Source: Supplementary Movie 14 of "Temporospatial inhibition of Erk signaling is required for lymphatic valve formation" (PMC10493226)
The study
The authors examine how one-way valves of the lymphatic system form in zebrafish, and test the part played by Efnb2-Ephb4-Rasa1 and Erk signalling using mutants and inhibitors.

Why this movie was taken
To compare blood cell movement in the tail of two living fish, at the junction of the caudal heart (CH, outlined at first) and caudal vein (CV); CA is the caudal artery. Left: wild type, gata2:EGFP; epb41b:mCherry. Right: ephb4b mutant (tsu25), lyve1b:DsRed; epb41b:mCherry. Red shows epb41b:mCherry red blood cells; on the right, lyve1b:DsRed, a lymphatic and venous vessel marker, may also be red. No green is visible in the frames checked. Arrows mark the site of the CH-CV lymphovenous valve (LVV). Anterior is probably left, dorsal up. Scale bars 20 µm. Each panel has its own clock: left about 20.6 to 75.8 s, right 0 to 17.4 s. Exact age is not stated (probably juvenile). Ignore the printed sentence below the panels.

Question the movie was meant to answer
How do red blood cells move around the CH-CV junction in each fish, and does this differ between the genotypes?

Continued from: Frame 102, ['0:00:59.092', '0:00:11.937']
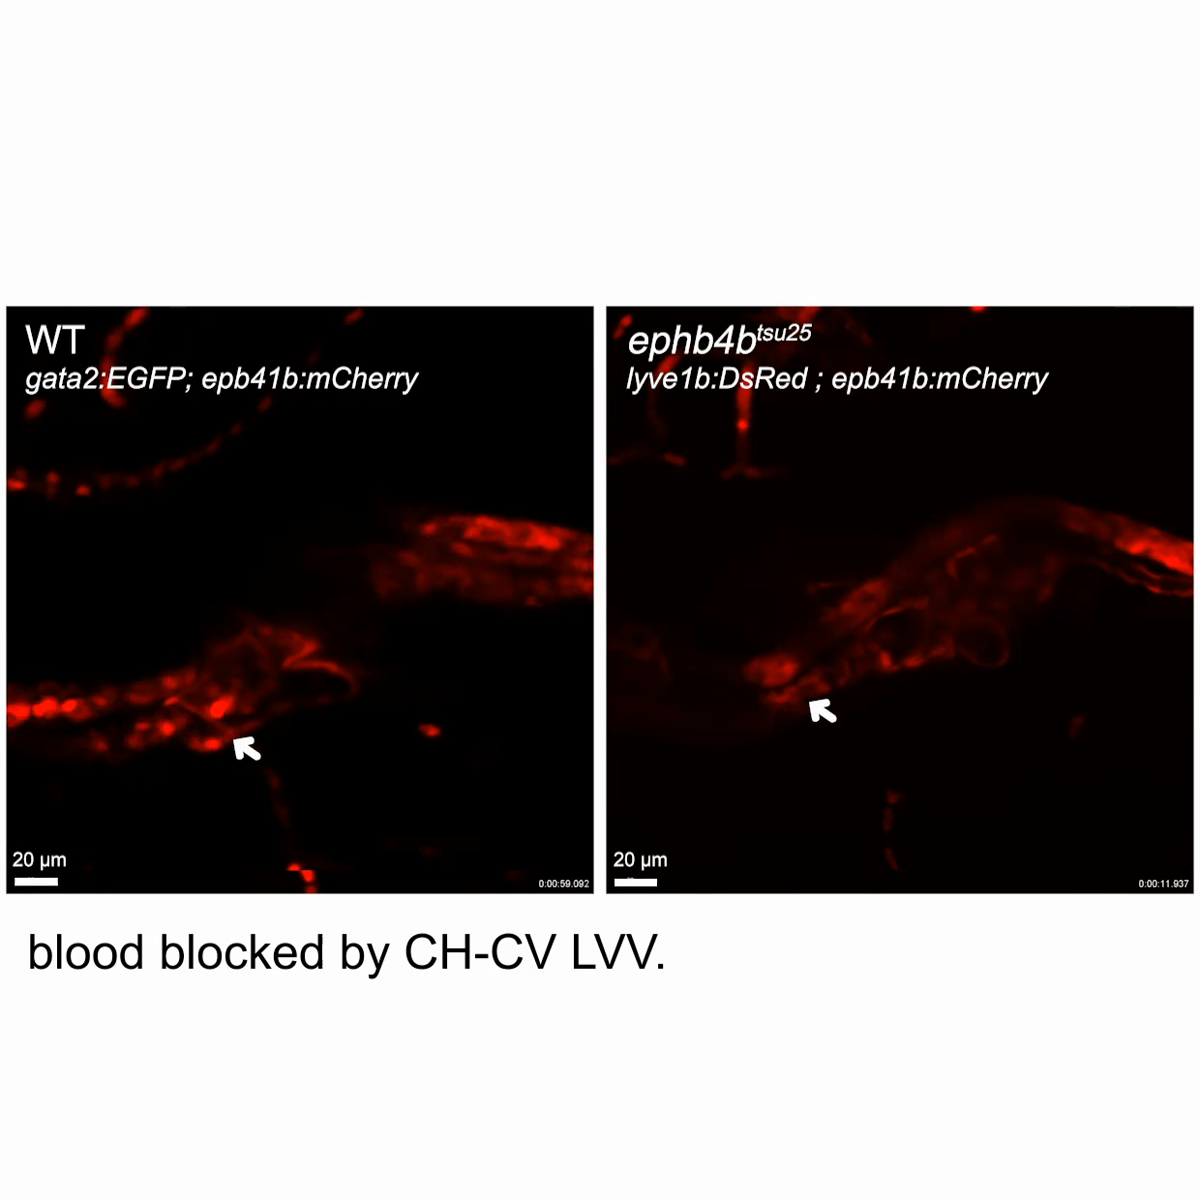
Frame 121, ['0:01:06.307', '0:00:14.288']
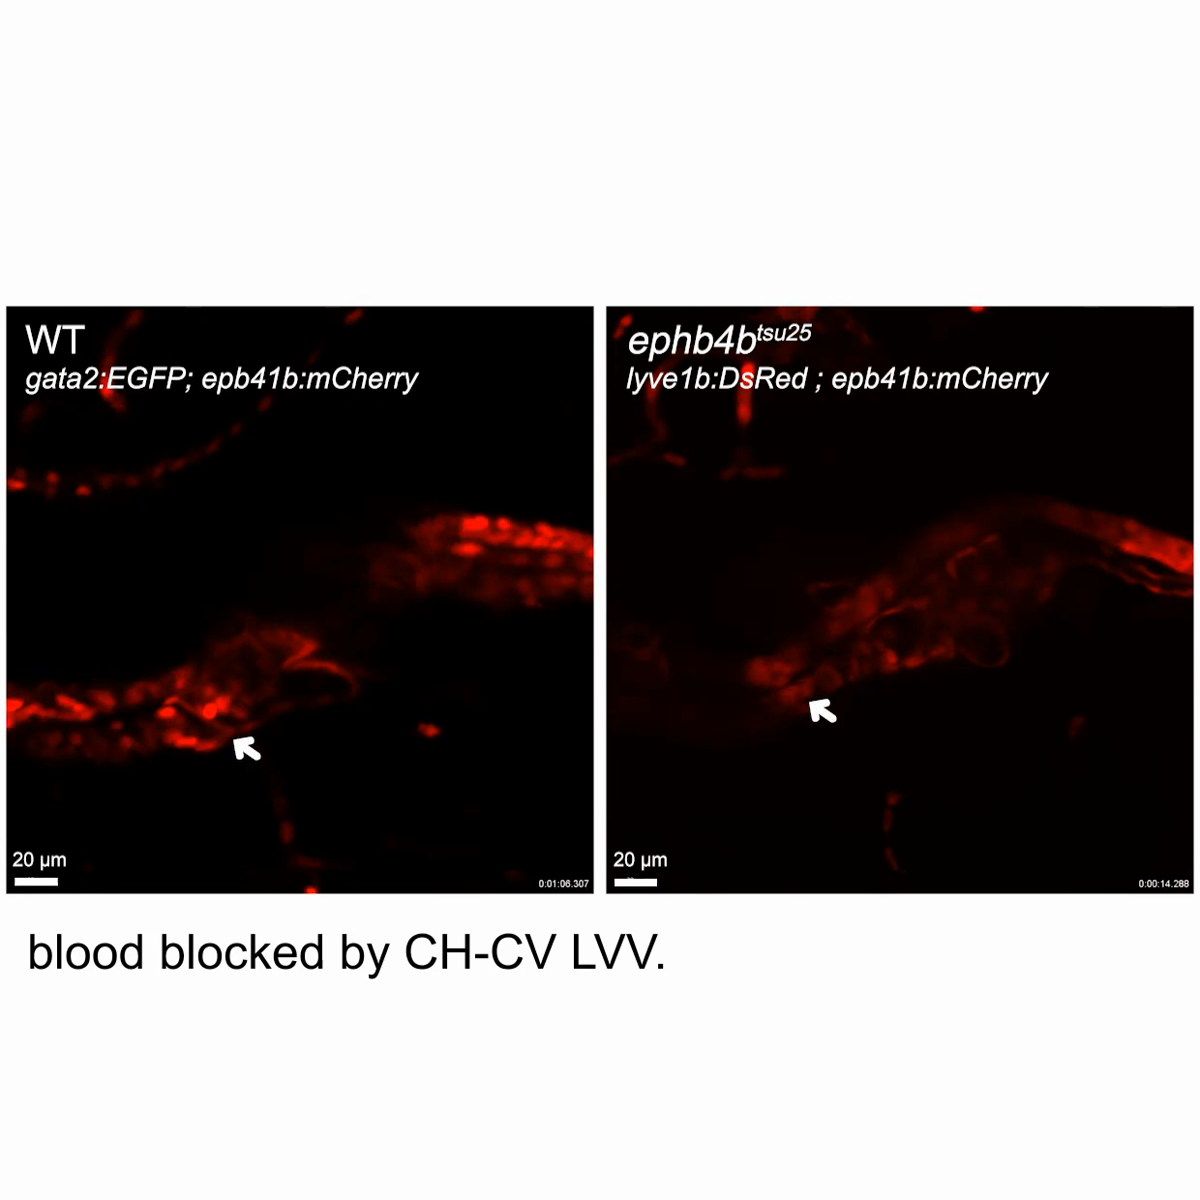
The wild-type valve holds through at least two waves of venous red blood cells while the blood at its inner face stays trapped. Over about 7 s, epb41b:mCherry cells in the vein thin out, leaving the oblique line clearly exposed, then gather again and pack densely under it, the last wave peaking near 65.5 s. Behind the line, the bright cells at the mouth stay within about 1 to 2 µm of the same spot for most of this time, and only begin to edge toward the line's anterior end in the last second. A crowd on one side that does not displace cells on the other is what a closed partition would give. The standstill also means little outflow during this phase; the cells may be waiting for the chamber to contract, or sticking to the wall. The chamber behind the curved streaks stays dark.

In the mutant, over about 2.4 s, the cells that entered earlier move about 4 to 6 µm deeper, and the following one about 9 µm, rounding up as it clears the arrow. The rod-shaped cell ahead gains about 2 µm. The file is thus filling the anterior chamber from the vein, while the streaks and dark spaces farther in stay fixed.

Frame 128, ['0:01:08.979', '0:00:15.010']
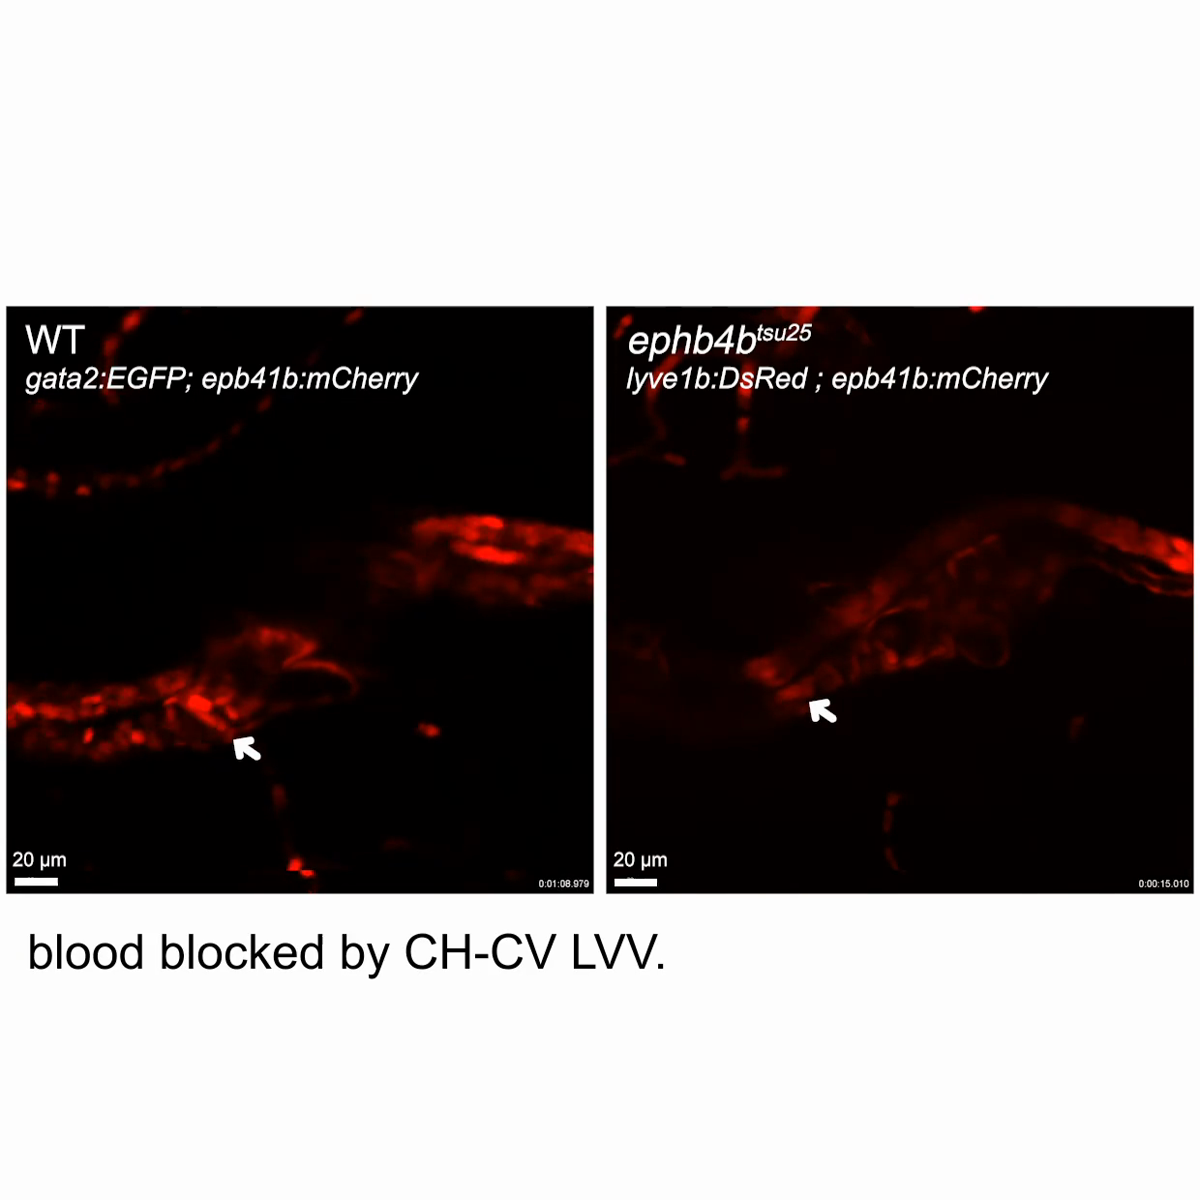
Blood in the wild-type vein moves off from the valve while red blood cells inside the chamber start to move again and load the outlet. Over about 2.7 s, a clump of epb41b:mCherry cells beneath the oblique line shifts anteriorly and disperses, probably carried along the vein. From about 68 s the cells that had stood still spread along the chamber face of the line down to the arrow, joined by others, and form a bright oblique band there. Its sharp lower edge follows the line, with the dark strip below it, so these cells lie on the inner face. Falling venous pressure or a chamber contraction would explain why both sides change together, but neither is measured. The chamber behind the curved streaks stays dark. In the large posterior vessel, a bright cell seems to move posteriorly, slow and drift back before streaks return, hinting at a brief stall in flow there, if it is one cell.

In the mutant, over about 0.7 s, the cells inside the chamber end close to where they began. The file has paused rather than reversed, and the patches that dim dorsally belong to the neighbouring vessel.

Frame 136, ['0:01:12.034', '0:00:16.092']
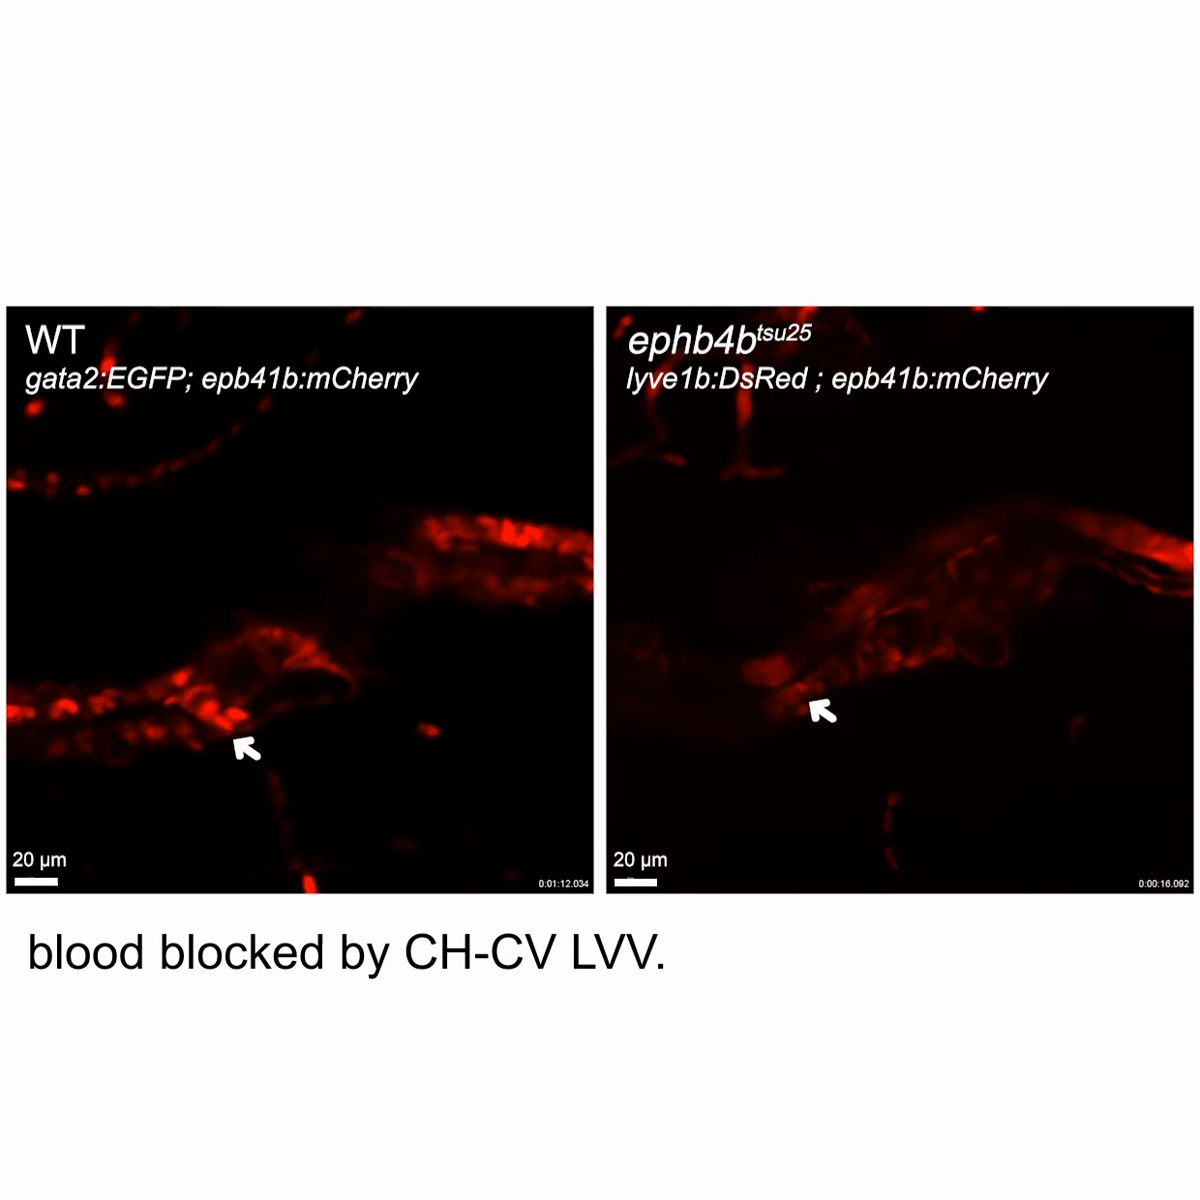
Red blood cells in the wild type advance along the inner face of the valve and then stall there, as expected if the outlet is closed. Over about 3 s, the oblique epb41b:mCherry band resolves into separate oval cells. In the first half, the bright signal shifts toward the arrow, roughly one cell length. Two or three cells then sit at the ventral corner beside the arrow for about 1.5 s without going farther, while traffic in the vein thins. The line runs beneath them, so they are a queue of movable cells on the chamber side, probably held in the angle between leaflet and ventral wall. That the vein is now fairly empty yet the cells do not leave suggests that the outlet needs a push from the chamber to open. Signal near the curved streaks becomes fuller, perhaps from cells in that pocket, yet the chamber behind stays dark.

In the mutant, over about 1.1 s, the file steps forward again: the cells that entered past the arrow advance about 3 to 5 µm and the rod-shaped cell about 2 µm. The signal at the venous end follows up to the arrow, so fresh cells probably replace those that move in.

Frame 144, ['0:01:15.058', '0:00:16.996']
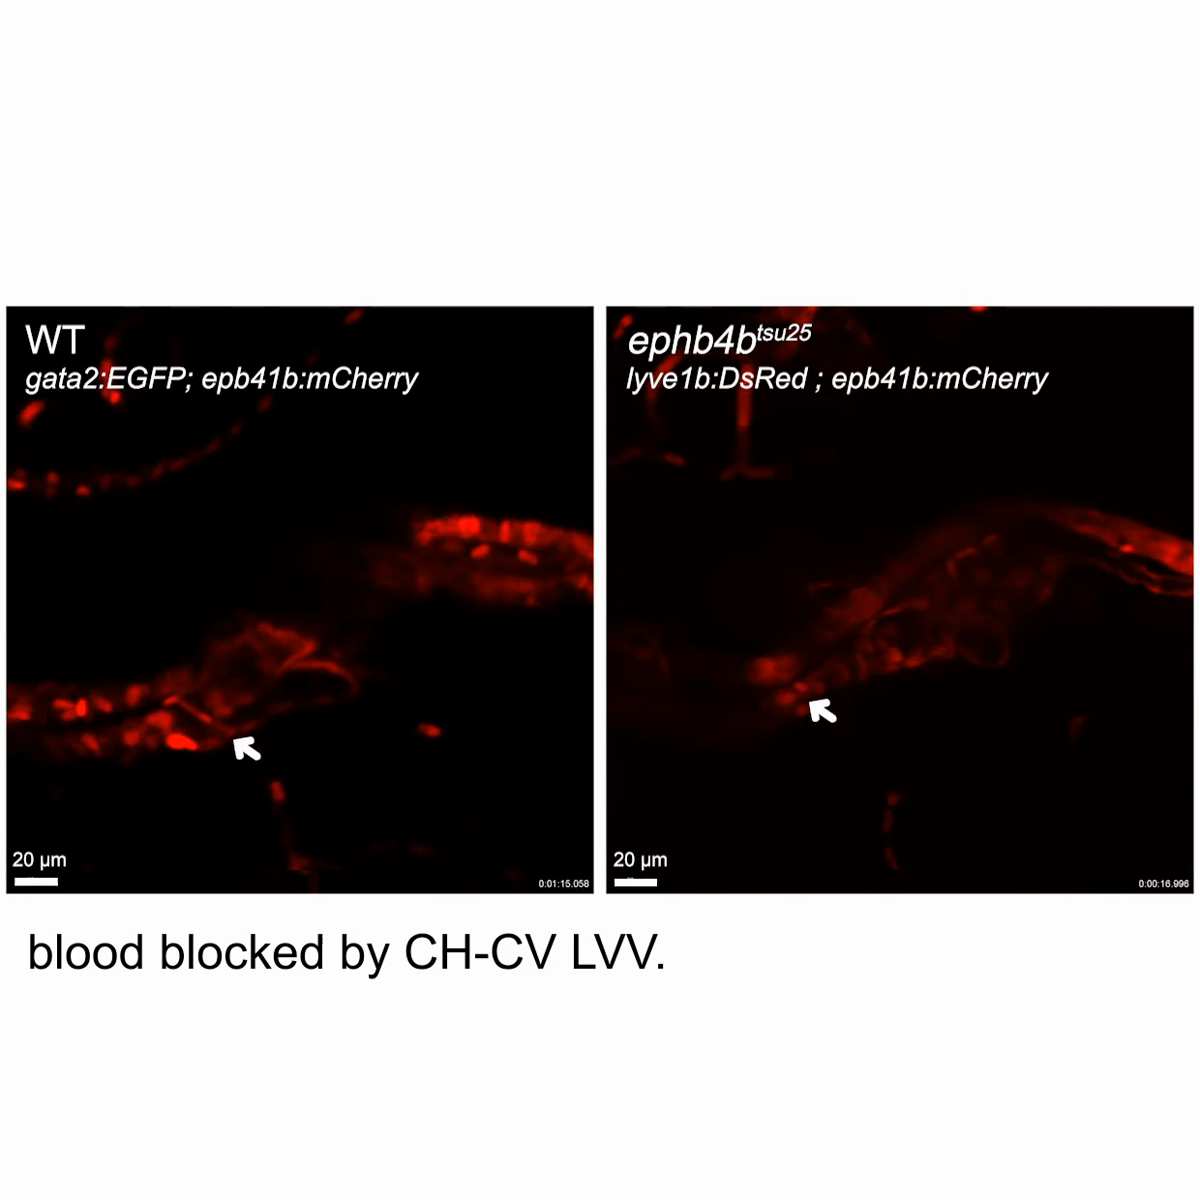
The wild-type chamber empties its mouth at the arrow while red blood cells appear on the venous side, the best sign here of outflow through the valve. Over about 3 s, the queue of epb41b:mCherry cells on the inner face shrinks to one by the arrow and then clears, and the chamber-side signal falls by about half, exposing the oblique line where it lay before. As the queue shrinks, a thin curved signal appears beneath the line, running from the arrow along the vein's ventral wall, followed by separate bright cells there. Queued cells have probably slipped around the fold's free end into the vein, though none can be followed across and fresh venous cells could add to them. The line itself does not swing visibly, so any opening is small, brief or out of this plane. The chamber behind the curved streaks stays dark.

In the mutant, about 0.9 s passes and the file rests, moving less than 1 µm. The entered cells remain inside the chamber. The broad, dim signal around the deeper dark spaces has not moved at all, so it is mostly lyve1b:DsRed in the wall rather than blood.

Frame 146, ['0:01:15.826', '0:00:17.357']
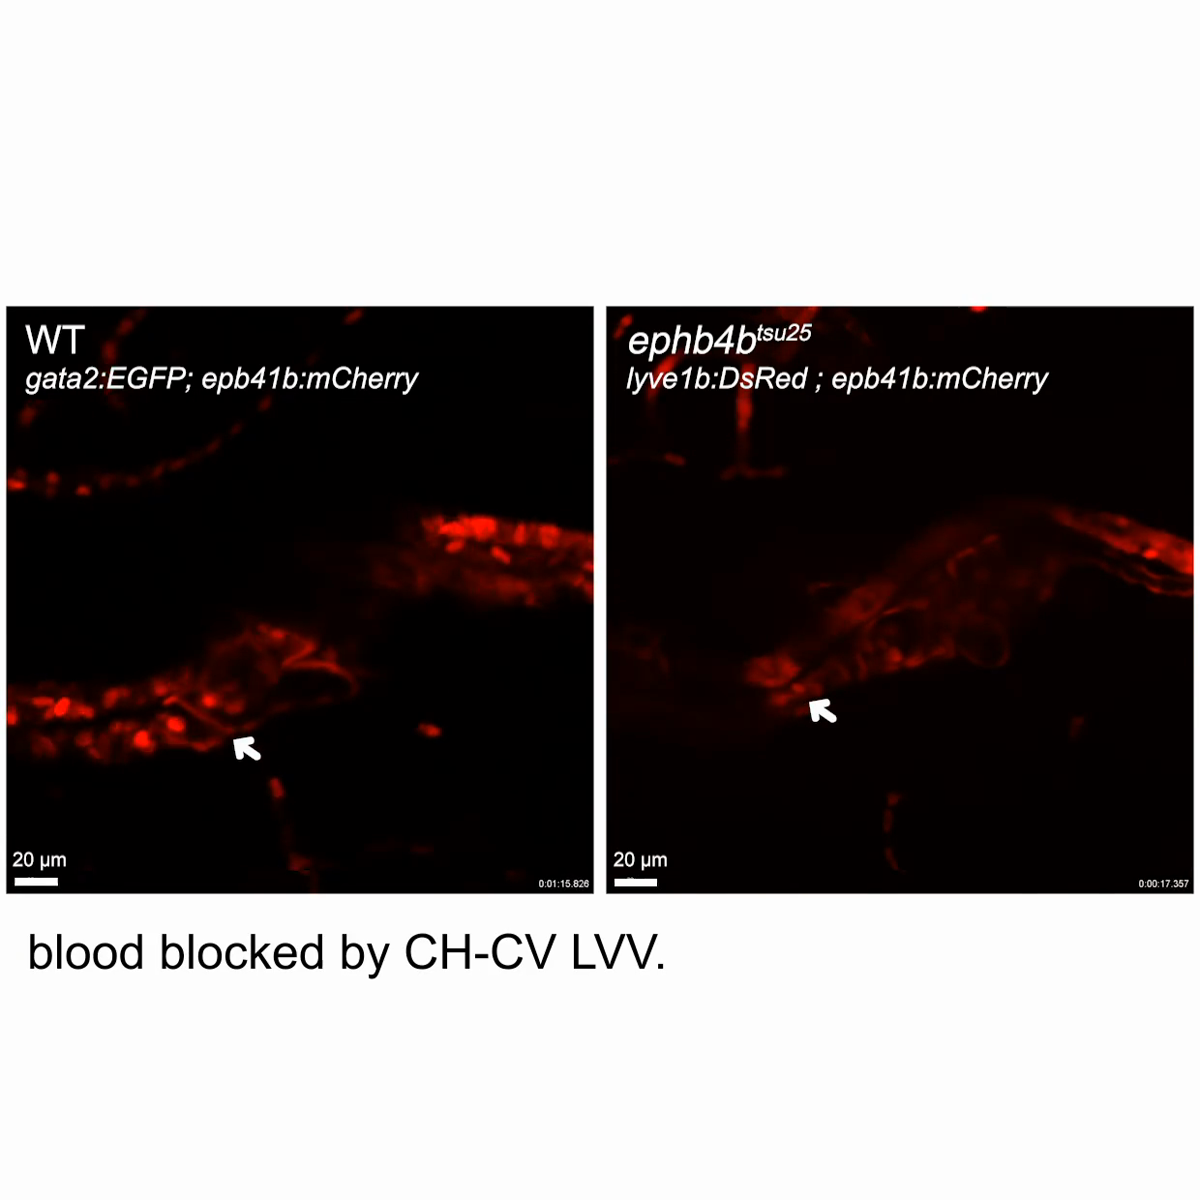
Venous blood in the wild type moves away from the valve toward the head, while the chamber takes none of it in. The large epb41b:mCherry cell beneath the oblique line shifts anteriorly by roughly 15 µm in 0.8 s. Two separate cells in the large posterior vessel drift the same way at a similar pace, which suggests that a shared pressure pulse drives both, if I have matched the cells correctly. The oblique line stays put, so passing traffic does not sweep the presumed leaflet aside. A faint spot on its chamber face brightens almost in place; it may be a cell coming into focus or the start of the next load, but no crossing is seen. The chamber behind the curved streaks remains dark, consistent with a working valve.

In the mutant, over about 0.4 s, the file hardly moves, and it ends well inside the chamber: the rod-shaped cell lies about 25 µm deeper than at the start, and the two cells that were at the arrow at about 4 s lie about 25 µm beyond it. Blood has entered against the proper direction, past the place where the valve should be. This, rather than the broad fixed signal, is the sign that the junction fails to close.

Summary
The caudal heart passes its fluid into the caudal vein, and a valve at the outlet should open for outflow and close against venous blood. In the wild type (20.6–75.8 s), a fixed oblique line, about 32 µm long and probably a valve leaflet or its rim, separates two groups of epb41b:mCherry red blood cells. On its chamber side, cells repeatedly gather (about 21–24, 30–34, 50–51 and 66–73 s) and clear (29, 47.5, 53 and 74–75 s). Several drift to the line from the curved streaks deeper in the chamber; one covers about 20 µm between 53.3 and 55.6 s, then stalls for many seconds. On the venous side, cells crowd (about 25, 41.5, 59.5, 65.5 and 74.7 s) and move off, and none is seen to enter. The chamber behind the streaks stays dark.

In the ephb4b mutant (0–17.4 s), a file of cells moves into the chamber past the arrow. A rod-shaped cell near the ventral wall moves about 25 µm deeper over the movie, and two cells at the arrow at about 4 s end about 25 µm inside. They advance in shared steps with pauses and small reversals. The deeper streaks and dark spaces stay fixed, so they are probably lyve1b:DsRed-labelled wall, and the changing band along the dorsal edge is a separate vessel.

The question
Yes, for these two fish. In the wild type, cells inside the chamber move toward the outlet and venous cells pass by without being seen to enter (35.1, 53.3, 66.3 and 75.1 s), as a one-way valve would give; the outward crossing itself is probable but not resolved. In the mutant, cells can be followed inward through the valve site (4.2, 9.9, 14.3 and 17.4 s). The broad mutant signal should not be counted as blood, since lyve1b:DsRed in the wall explains the fixed part. One fish per genotype, one plane and unequal durations limit the comparison.

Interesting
First, the wild-type chamber carries blood without being refluxed: its cells come from deeper in the chamber. Blood in a lymphatic pump is therefore not proof of valve failure; direction is. Confidence is fairly high for the direction, lower for the source. Photoconverting red blood cells in the caudal fin or in the vein would show which reach the chamber.

Second, the wild-type line barely moves even as the mouth empties at the arrow. The outlet may be a small slit at the leaflet's free end that opens briefly. Confidence is moderate that the line is a fixed structure and low for the slit; high-speed volumetric imaging of gata2:EGFP with red blood cells would test it.

Third, the mutant file advances in steps, sometimes slipping back 1 or 2 µm, and the chamber never expels it. Without a valve, pressure pulses may ratchet blood inward because the chamber cannot hold a pressure difference. Confidence is moderate for the stepping and low for its cause. Recording heart and caudal heart beats alongside the file, then slowing the heart, would show which sets the steps.

